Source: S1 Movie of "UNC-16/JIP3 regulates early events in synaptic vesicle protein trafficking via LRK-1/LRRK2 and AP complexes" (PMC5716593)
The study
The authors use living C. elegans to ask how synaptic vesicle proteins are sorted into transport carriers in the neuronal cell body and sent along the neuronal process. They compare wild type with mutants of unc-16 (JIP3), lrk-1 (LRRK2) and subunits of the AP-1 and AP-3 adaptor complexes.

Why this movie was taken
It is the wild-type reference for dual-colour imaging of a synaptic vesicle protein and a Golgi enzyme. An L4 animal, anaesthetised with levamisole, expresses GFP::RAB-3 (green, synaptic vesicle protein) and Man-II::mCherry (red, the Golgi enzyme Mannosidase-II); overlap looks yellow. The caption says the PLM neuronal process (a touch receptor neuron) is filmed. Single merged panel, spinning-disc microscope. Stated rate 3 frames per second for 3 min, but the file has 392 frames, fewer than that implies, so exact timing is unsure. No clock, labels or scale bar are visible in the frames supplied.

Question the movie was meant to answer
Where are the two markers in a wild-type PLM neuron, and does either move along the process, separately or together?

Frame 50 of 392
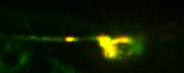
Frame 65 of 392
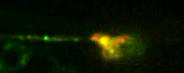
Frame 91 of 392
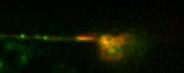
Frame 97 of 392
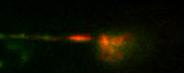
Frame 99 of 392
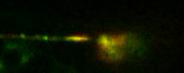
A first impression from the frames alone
Three Golgi-derived carriers pause or turn back near the same stretch of process. Seen: a RAB-3-dominated punctum or pair sits at nearly the same distance from the cell body from about frame 65 to beyond 313. The first Mannosidase-II-rich compartment stalls just inside this place (about 34-45). The front of the first detached tubule stops just short of it (about 128) and reverses. The second carrier stops beside it (323-324), then pauses at about the same distance (about 347) before running home. Small mixed spots go past. Inference: a local feature, such as microtubule ends, actin, crowding or dynein loading, may stop large Golgi carriers and favour their return. Other work in C. elegans neurons reports vesicle pausing at microtubule ends and at actin-rich or crowded sites. Distances were judged from sampled frames of one cell, so coincidence is possible.

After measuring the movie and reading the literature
Golgi carriers turn near one axon stretch, loosely
In one worm neuron, three of seven measured outward excursions of Golgi-enzyme compartments ended within about a micrometre of a long-lived vesicle cluster, but others ended elsewhere and two compartments went straight through that spot, so a special turning point there is not supported.

The tests this claim needs come first. It needs the same turning place in other wild-type neurons, which cannot be checked because no second wild-type Mannosidase-II movie exists. It needs markers for microtubule ends, actin or dynein, which are absent. It needs the clustering to survive correction for having chosen the site afterwards; that test was run and failed.

What is seen is one cell. A RAB-3 punctum sits at x=45-46 through most of the movie, about 6-7 um from the Golgi edge on an inferred scale. It brightened when an outgoing particle reached it at frame 64 and was nearly gone by frame 348. Background tissue hardly moves after frame 17. Outer edges of three detached Mannosidase-II compartments reached 48, 54 and 45 before turning back, so the geometric core of the observation stands.

The histories do not fit a stop point. The first compartment came from outside, ran inward straight through the site, overshot, backed up beside it and went home. The later carrier split: one part stalled about 48 frames at x=70 and only later turned at 47; the other went out through the site to about 18. Three tubules still attached to the Golgi retracted from 84, 76 and 75. That is 3 of 7 outward excursions near the site, with two crossings that did not turn.

Naively, three outer edges that close give p=0.014; with compartment centres, 0.18. Allowing any of the eight RAB-3 sites gives 0.084 for the three, 0.23 for the four detached excursions and 0.84 for all seven. Outer edges do lie closer to RAB-3 sites than uniform points (p=0.01), but centres do not (p=0.11), and the points are not independent. Some pausing beside stationary RAB-3 material remains possible; a preferred turnaround is not supported.

By eye, carriers pause at or join stationary clusters in unc-16, wild-type and unc-101 movies.

The source paper does not analyse pauses or turns. Its Fig 1d wild-type Mannosidase-II kymograph is empty, and the S1 caption says the enzyme stays in the cell body. The nearest paper opened is a review describing stationary cargo and actin-rich regions as obstacles to moving cargo; pausing with rare reversal at microtubule ends is also known. A 2023 paper on reversals and stationary clusters is known here by title only. What is left as new is the Golgi-enzyme cargo, in one cell.

Verdict: loosely clustered turns, most likely ordinary bidirectional transport. Causes are untested.

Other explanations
1. A local structural feature at x about 45-55 (microtubule ends, actin, crowding) that stalls large detached carriers: about 20%. For: clustered outer edges; an outgoing RAB-3 particle was caught there at f64; the outgoing split-off part slowed at x=39-46 in f290-300. Against: 2 crossings without a turn, longer stall elsewhere, corrected p=0.23, 1 cell. At microtubule ends, synaptic vesicle precursors traverse in more than 0.7 of attempts and reverse in about 0.05, so microtubule ends alone do not predict steady reversal. Untested: needs markers.

2. A gatekeeper or retrieval zone returning escaped Golgi membrane (dynein loading): about 5%. For: three compartments (first carrier, tubule, second carrier) ended at the cell body. Against: one was already at x about 22 at the start, another reached about 18, and turns are spread. Untested: no motor marker.

3. Imaging artefact (drift, refocusing, splicing): about 3%. Against: stable ring, no duplicates. The f320-324 brightness step does fall on one of the claimed stops.

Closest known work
Nearest opened: PMC6823667 (passages), review stating that stationary cargo and actin-rich regions physically stall moving cargo of any type (citing Sood et al. 2018) and that reversals may help cargo pass obstacles. Same: pausing at stationary cargo. Left as new: only that the cargo here carries a Golgi enzyme, in one wild-type PLM.

PMC7873188 (passages): vesicle precursors in C. elegans motor neurons pause at microtubule ends; most traverse, few reverse. Differs in cargo and in having marked microtubule ends.

PMC11081264 (passages): wild-type PLM SV-lysosomes stay in the first 25 um and move mainly retrogradely; RAB-3 carriers largely exclude Man-II. Same region, different cargo, no turning site in the passages read.

PMC4814528 (passages): review of exclusion and retrieval of somatodendritic organelles in the proximal axon, mostly mammalian. Same idea as the gatekeeper rival.

Not opened: Vasudevan et al. 2023, J Cell Sci, 'Transport of synaptic vesicles is modulated by vesicular reversals and stationary cargo clusters', known only as a title in PMC11081264's references, not returned by search; probably the closest precedent. PMC5581344: abstract only.

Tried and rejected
- Site-choice and denominator correction: went against the claim (p=0.084, 0.23, 0.84).
- Pick-up of the RAB-3 punctum by the second carrier: rejected. Contrast had already fallen to 51 by f283-320, a small residual at x=48-49 is present at f331 and f350, and the carrier's green/red ratio is 0.65, 0.67, 0.66 before, at and after the site. The integrated version was contaminated by neighbouring puncta and discarded.
- Automatic track of the split-off carrier locked onto the stalled part; redone with a hand guide line, +/-4 px search.
- Drift or repeated frames: rejected.
- S6 path tracing left the process in places, so used only by eye.
- Could not be run: the same test in other wild-type Man-II cells; microtubule, actin or dynein markers.

